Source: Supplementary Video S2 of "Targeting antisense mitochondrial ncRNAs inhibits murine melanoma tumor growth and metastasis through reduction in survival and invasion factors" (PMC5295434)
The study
The authors use antisense oligonucleotides (ASOs) to knock down antisense noncoding mitochondrial RNAs in mouse melanoma cells and tumours, and also test non-tumour mouse cells.

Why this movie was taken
It belongs to a set of three comparing C2C12 mouse myoblasts transfected with the targeting oligonucleotide ASO-1560S, transfected with the control oligonucleotide ASO-C (probably this movie), or left untreated. After treatment the cells were washed and switched to medium with 5% horse serum for 4 days to differentiate into myotubules. Single panel, live cells; it looks like transmitted light (probably phase contrast), with no fluorescent marker described, so the pinkish tint is not known to report anything. No clock or scale bar is visible in the frames supplied; frame interval, duration and magnification are not stated. The file has 502 frames, about 212 of them distinct.

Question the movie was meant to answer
What do the differentiated cells look like, and how do they behave during the recording?

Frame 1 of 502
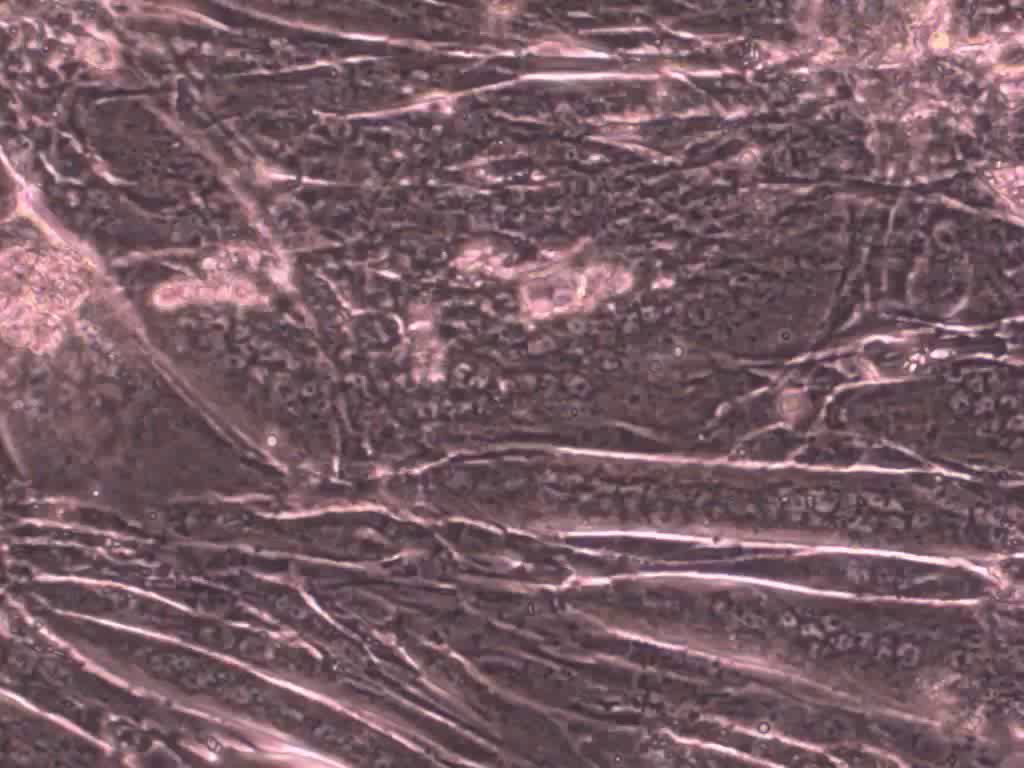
These are C2C12 myoblasts that have largely become a multinucleated muscle culture. In this line, lowering serum is known to bring dividing myoblasts out of the cell cycle. MyoD and myogenin then switch on muscle genes, and Myomaker and Myomerger help the cells fuse into shared-cytoplasm tubes. As actin and myosin assemble into sarcomeres and the membrane and sarcoplasmic reticulum begin to handle calcium, many such tubes start to twitch without any nerve.

Here, myotubes lie roughly parallel in the lower half, their long edges refracting brightly. Between those edges sit rows and crowds of small ring-like bodies, most likely nuclei with dark nucleoli, many to one cytoplasm, which is the sign of fusion. In the middle, the crowded nuclei have no clear cell borders around them, so this may be a broad, flattened syncytium or several overlapping tubes. Thin spindle and branched cells between tubes are probably unfused myoblasts, and the bright, granular clumps probably rounded or dying cells.

The experiment asks whether these non-tumour cells still differentiate and function after oligonucleotide treatment, here probably the control ASO-C. The structure shows that fusion succeeded; a still frame cannot show sarcomeres at this resolution or contraction, so the coming frames must test whether the tubes shorten.

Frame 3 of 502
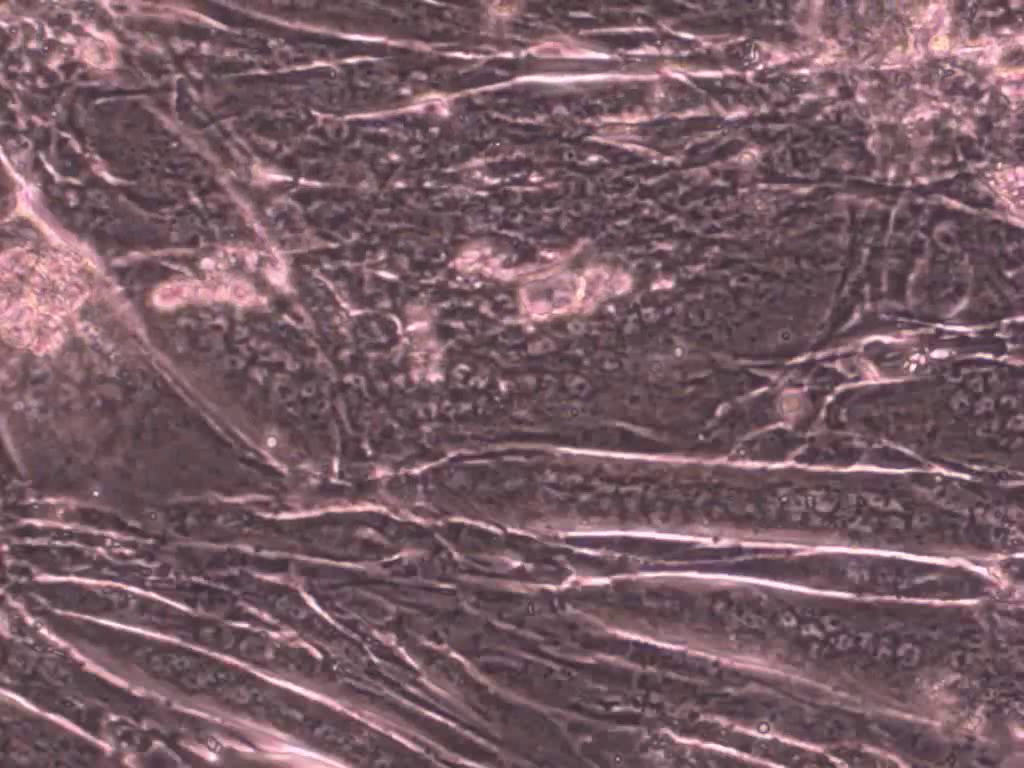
The crowded central muscle slides back as a unit, most likely relaxing from a contraction that was already under way when the recording began. Its nuclei, the diagonal strand and the tip and thickened body of the spindle cell above all shift together toward the strand side of the field, by up to about a third of a nucleus's width. The bright clumps move less, and the granular mass at the strand's upper end moves in a different direction. Shared movement that fades with distance is what a shortened, elastic cytoplasm would produce on lengthening again.

The parallel tubes in the lower half do not move over the same step, so neither a stage shift nor a jolt of the whole dish explains it. In muscle, relaxation is known to follow when calcium is pumped back into the sarcoplasmic reticulum and troponin and tropomyosin again block myosin's access to actin. No calcium is recorded here, and one movement alone does not show a twitch, so a matching pull in the opposite direction is the test.

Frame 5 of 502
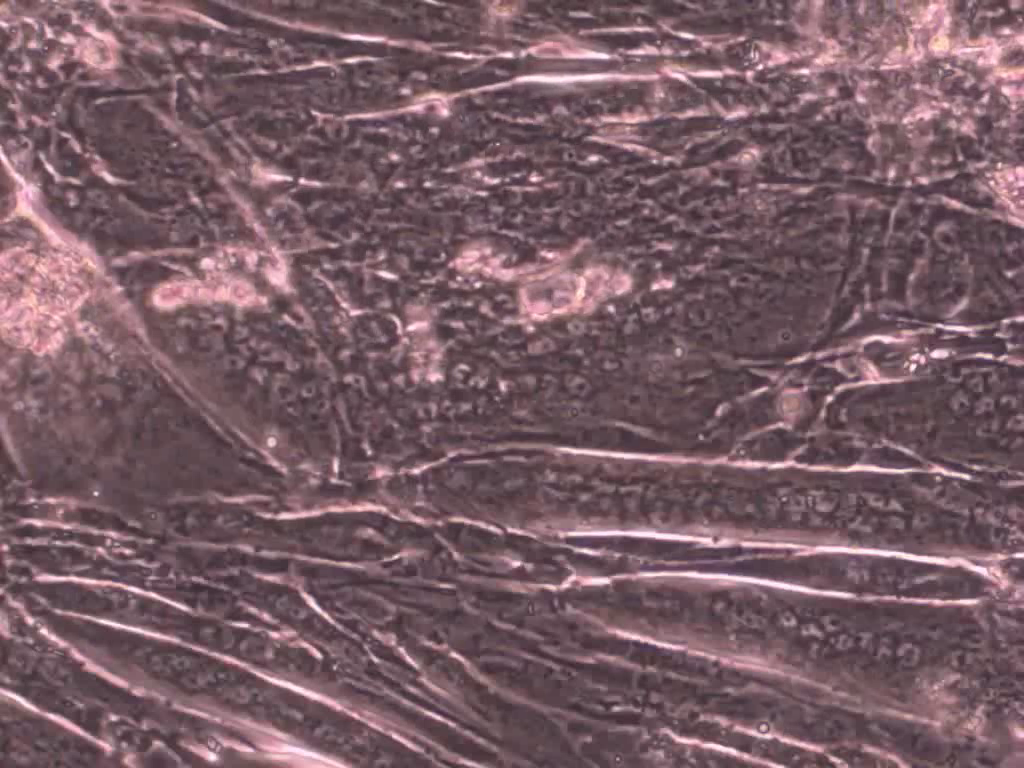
The central muscle is now at rest: nuclei beside the diagonal strand, the attached clump and the spindle cell above all hold the positions they reached after the preceding slide. This stillness fits the relaxed phase between contractions, when attachments and elastic cytoskeleton return the cytoplasm to its resting length.

The lower parallel tubes stay still as well, but for them it says less, because they did not move in the previous step either. They may be inactive, anchored too firmly to shorten, or not yet able to contract.

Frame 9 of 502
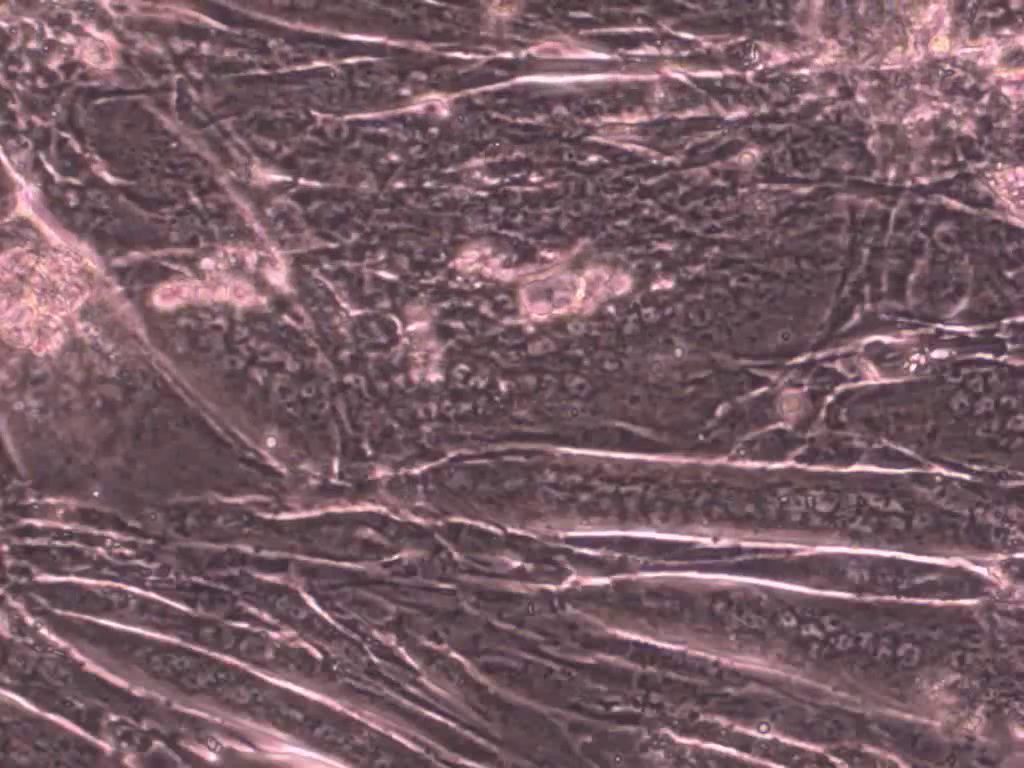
The central muscle stays relaxed. Its nuclei, the strand and the spindle cell above creep only slightly further in the direction of the earlier slide, less than a fiftieth of a nucleus's width in the central area, so the cytoplasm has almost finished lengthening. A fast return followed by a slow tail is what a stretched elastic material held by attachments would do, and in muscle it may also reflect the last calcium being cleared.

The lower tubes and the unfused branched cells beside them keep their outlines. That says nothing about the motility of the branched cells, because crawling and fusion are known to take minutes to hours, whereas a muscle twitch can be over in a fraction of a second.

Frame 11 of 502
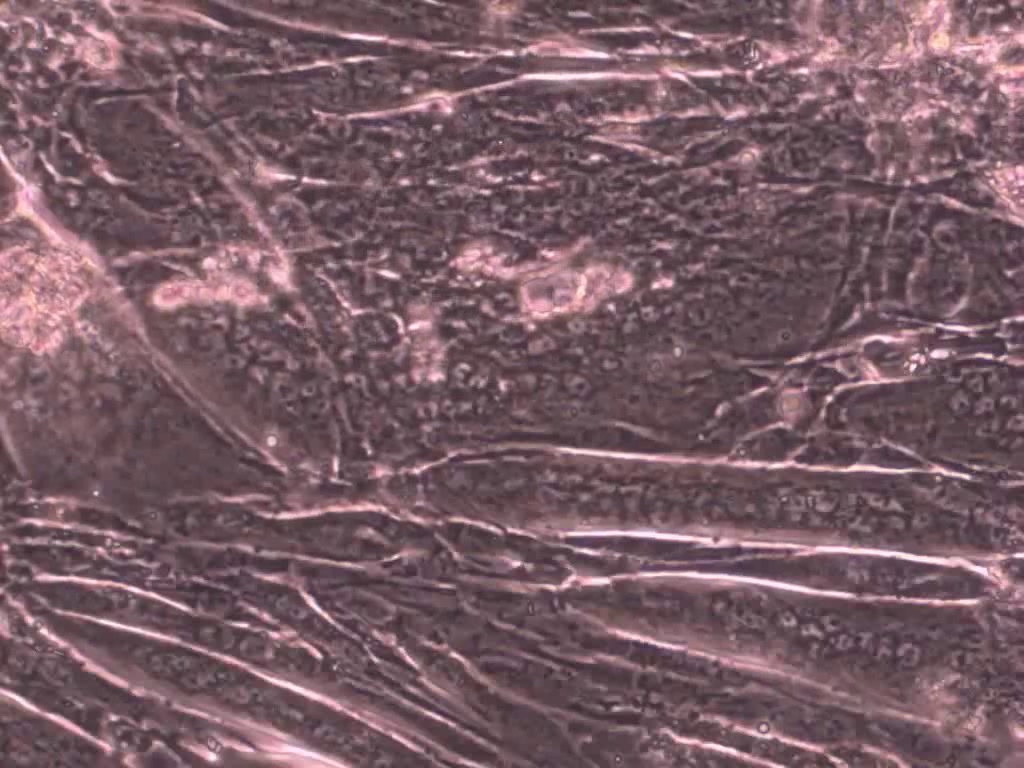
The central muscle contracts. Between these frames its nuclei, the diagonal strand, the fine streaks and the spindle cell above are pulled together away from the strand side and toward the far upper part of the field, by up to about a third of a nucleus's width. They return to the same place they held at the start, so the earlier slide was the relaxation half of a cycle.

The pull is uneven in a way that shows where force acts. It grows from almost nothing beyond the strand to its maximum among the central nuclei, then falls to nothing past the large clumps. The stretch near the strand is therefore being drawn out by about 2%, while the stretch toward and past the clumps shortens by a little over 1%. That would be expected if active sarcomeres lie mainly on the clump side, pulling on more passive tissue near the strand.

The granular masses at the strand's upper end and in the far upper corner move in the same step but in other directions, so more than one tube or attachment is involved. The lower parallel tubes barely move, which rules out movement of the whole dish. Myosin pulling on actin after calcium release is the likely cause, though neither is imaged.

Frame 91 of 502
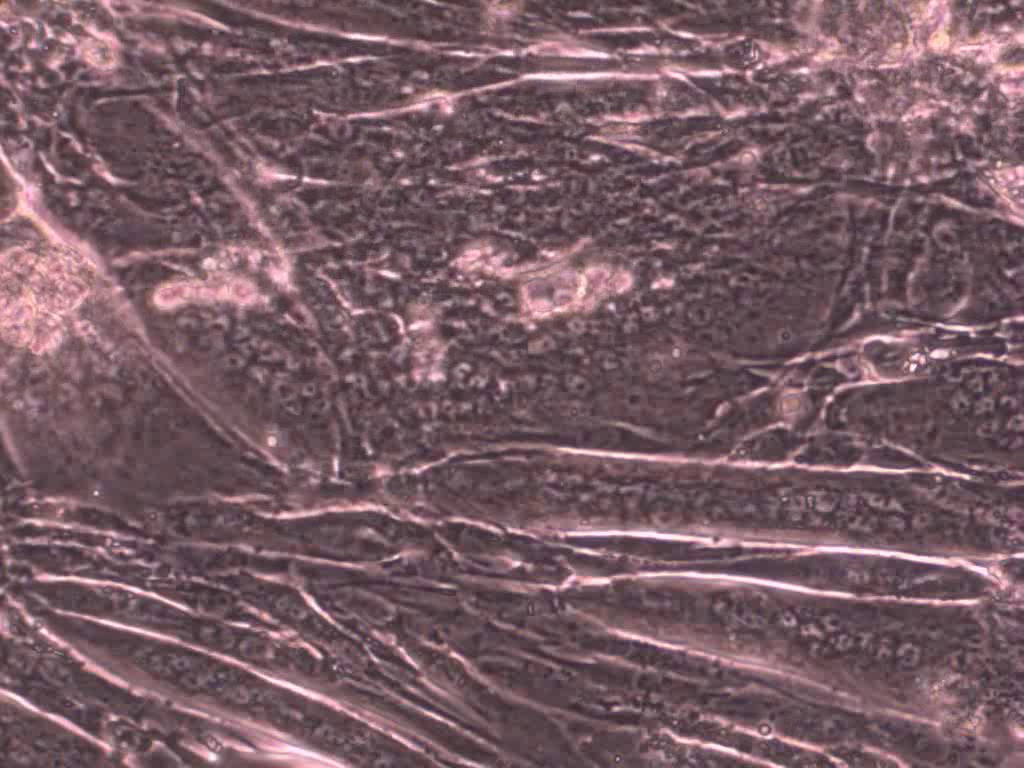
The central muscle twitches rhythmically. It contracts seven more times over this interval, at first every 13 frames and then every 10 or 11, and frame 91 catches it contracted. Each time the nuclei and strand jump to the same displaced position within about a frame, hold for roughly two to five frames, and return. Most twitches are nearly equal in size, though one early one looks only about half as large.

A repeating, nearly all-or-none pull is what an excitable membrane firing a train of action potentials would produce, each releasing calcium to the sarcomeres. C2C12 myotubes are known to contract spontaneously after prolonged differentiation (PMC6555731), although robust contraction is uncommon under ordinary conditions (PMC4650824). The granular masses at the edges move in step with the centre, while the lower parallel tubes stay quiet, so activity is not uniform across the culture.

Beside the tubes, one unfused branched cell changes slowly. The bright band crossing the lower side of an oval body within it narrows a little while its neighbours stay put.

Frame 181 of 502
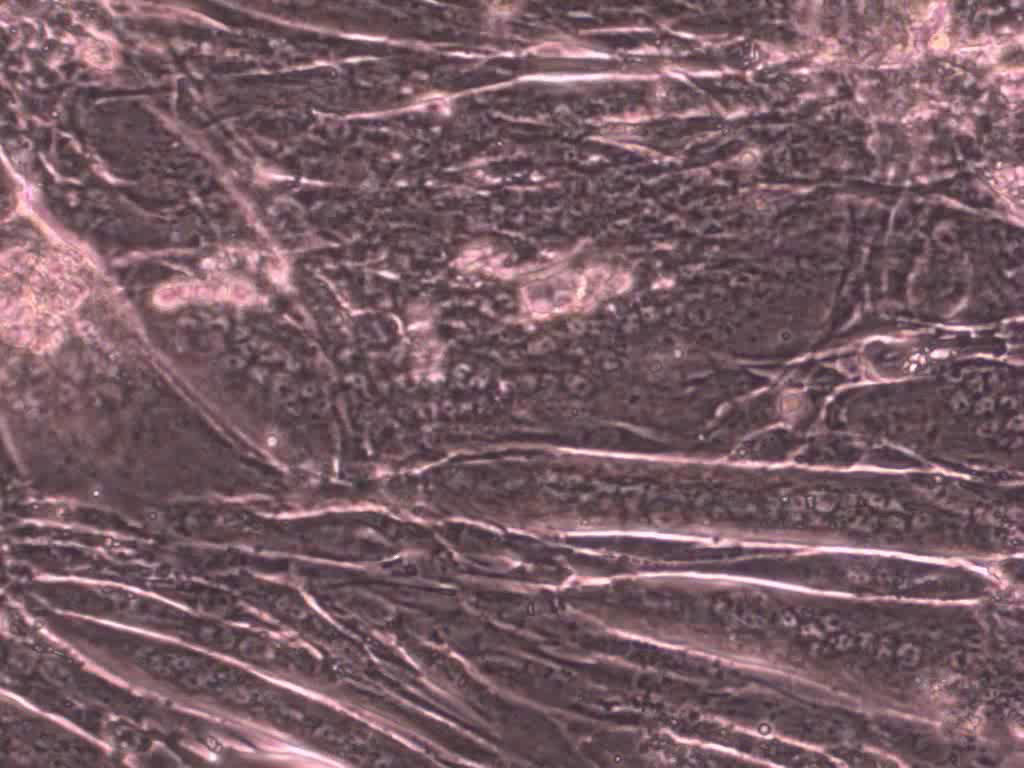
The central muscle keeps beating and settles into a steadier rhythm: nine contractions in this interval, spaced 9 to 11 frames apart and nearly equal in size. Frame 181 catches it partway through relaxation, with its nuclei still displaced by a little under half of a full twitch. Contraction takes about a frame, and most of the return takes two or three, followed by a slow creep back to rest. Faster shortening than lengthening is typical of muscle, where calcium release is known to be quicker than its removal, but no calcium signal is recorded here.

The far granular masses move with the central muscle to within about a frame. In cultured rat myotubes, near-simultaneous firing has been taken to mean that neighbouring tubes are electrically connected (PMC5095645); here mechanical pulling through shared attachments could also link them. The tubes have neither torn from their anchorage nor retracted, and the lower parallel tubes stay still.

In the branched cell the bright band continues to fade, so the rim of the oval body shows more completely.

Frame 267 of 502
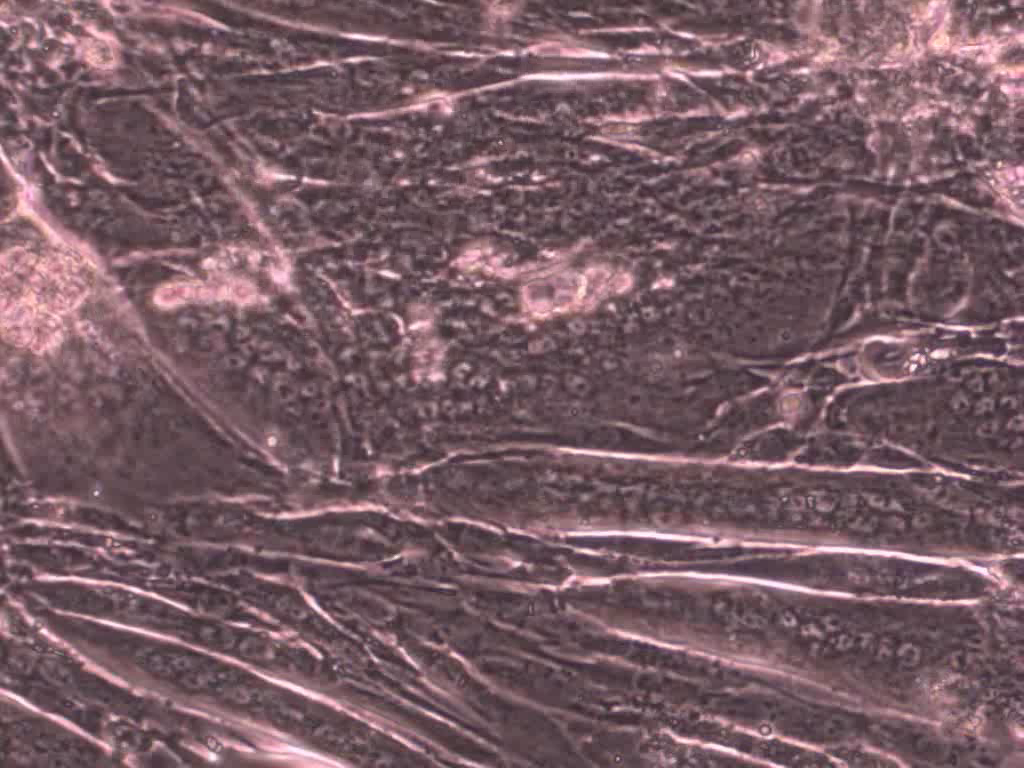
The central muscle contracts nine more times, mostly every 10 frames, with two short beats of about 8 frames and one long one of 12. Frame 267 shows it contracted. The twitches remain near the same size, so the tissue shows little sign of fatigue or failing calcium release. A rhythm that wanders briefly and then recovers would fit a spontaneous pacemaker-like membrane, but uneven timing of the recorded frames could produce the same scatter.

The bright clumps ride on the moving muscle, shifting less than the nuclei beside them and returning each time without shedding material. Their attachments are therefore strong enough to survive repeated pulling, and there is no visible sign of spreading cell death. The lower parallel tubes hold their length, so they are either inactive or resisting any force they make.

The branched cell's oval body now has a nearly complete rim, with the bright band reduced to a thin crescent.

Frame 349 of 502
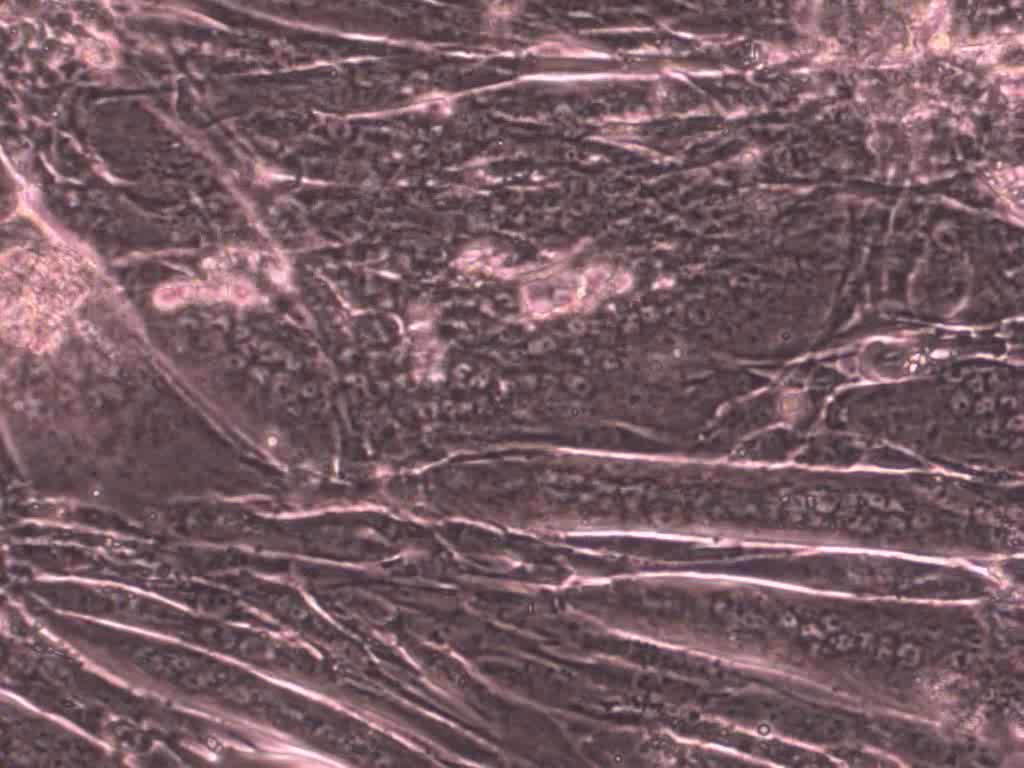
The central muscle contracts eight more times, every 9 to 11 frames, and frame 349 catches it relaxing, a little over halfway back from its peak. The nuclei, strand, streaks and spindle cell still move as one sheet, which argues against a single thin tube twitching alone among quiet neighbours. Either one broad syncytium shortens, or several overlapping tubes fire together and share the load.

Beat size stays near its earlier level, so the muscle is still restoring its ion gradients and supplying ATP fast enough to keep pace; both are inferred, not imaged. Between beats the nuclei return almost, but not quite, to their first resting place, having drifted slightly in the direction of the pull. That may be slow yielding of the attachments.

The lower parallel tubes remain still at the same length, with no retraction, new fusion or spreading cell death. The branched cell's oval body has become distinct, and its bright band has almost finished fading.

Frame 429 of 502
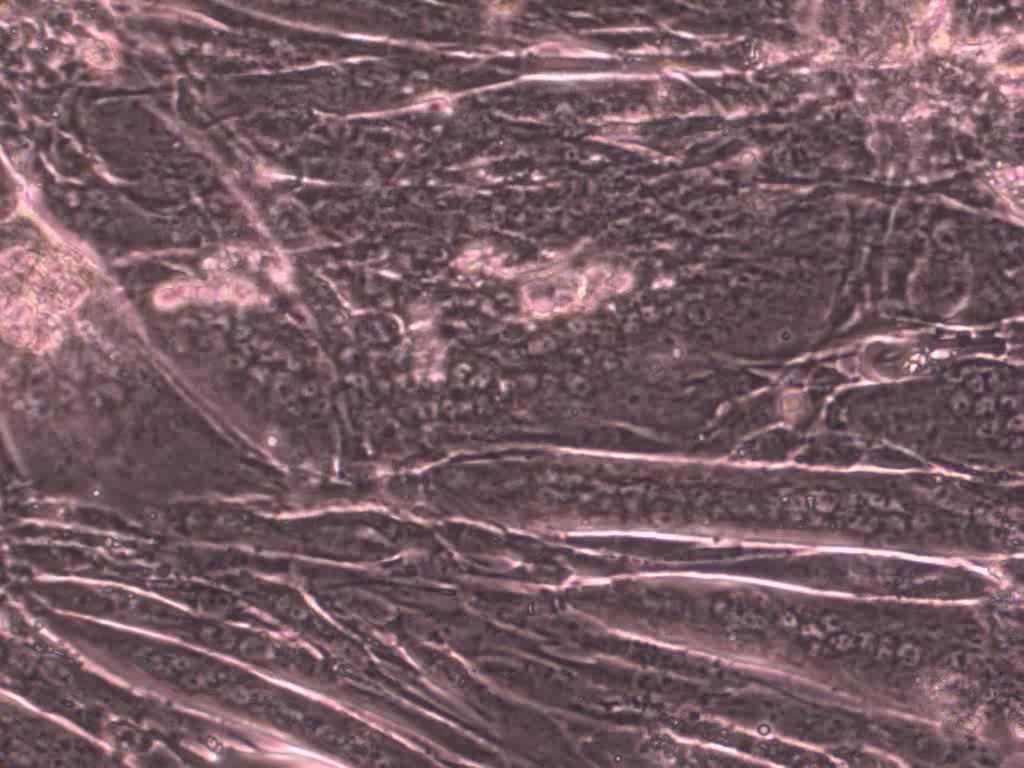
The central muscle keeps its rhythm, with eight more contractions at 9 to 11 frame intervals, and frame 429 catches it just after a peak. Each pull carries the nuclei by about a third of their width, as large as at the start. The membrane excitability, calcium handling and sarcomeres needed for contraction must therefore be working, even though none is directly imaged.

The muscle also remains anchored while it works. The clumps, the strand and the spindle cell return after every beat, and the nuclei lower in the central area, near the arched tube edge, are hardly displaced. Movement fades toward that edge, so force is probably absorbed there by adhesions to the dish or by tissue that is not contracting. The lower parallel tubes beyond it stay quiet.

The branched cell changes little more, so its slow remodelling has largely stopped while the muscle goes on beating.

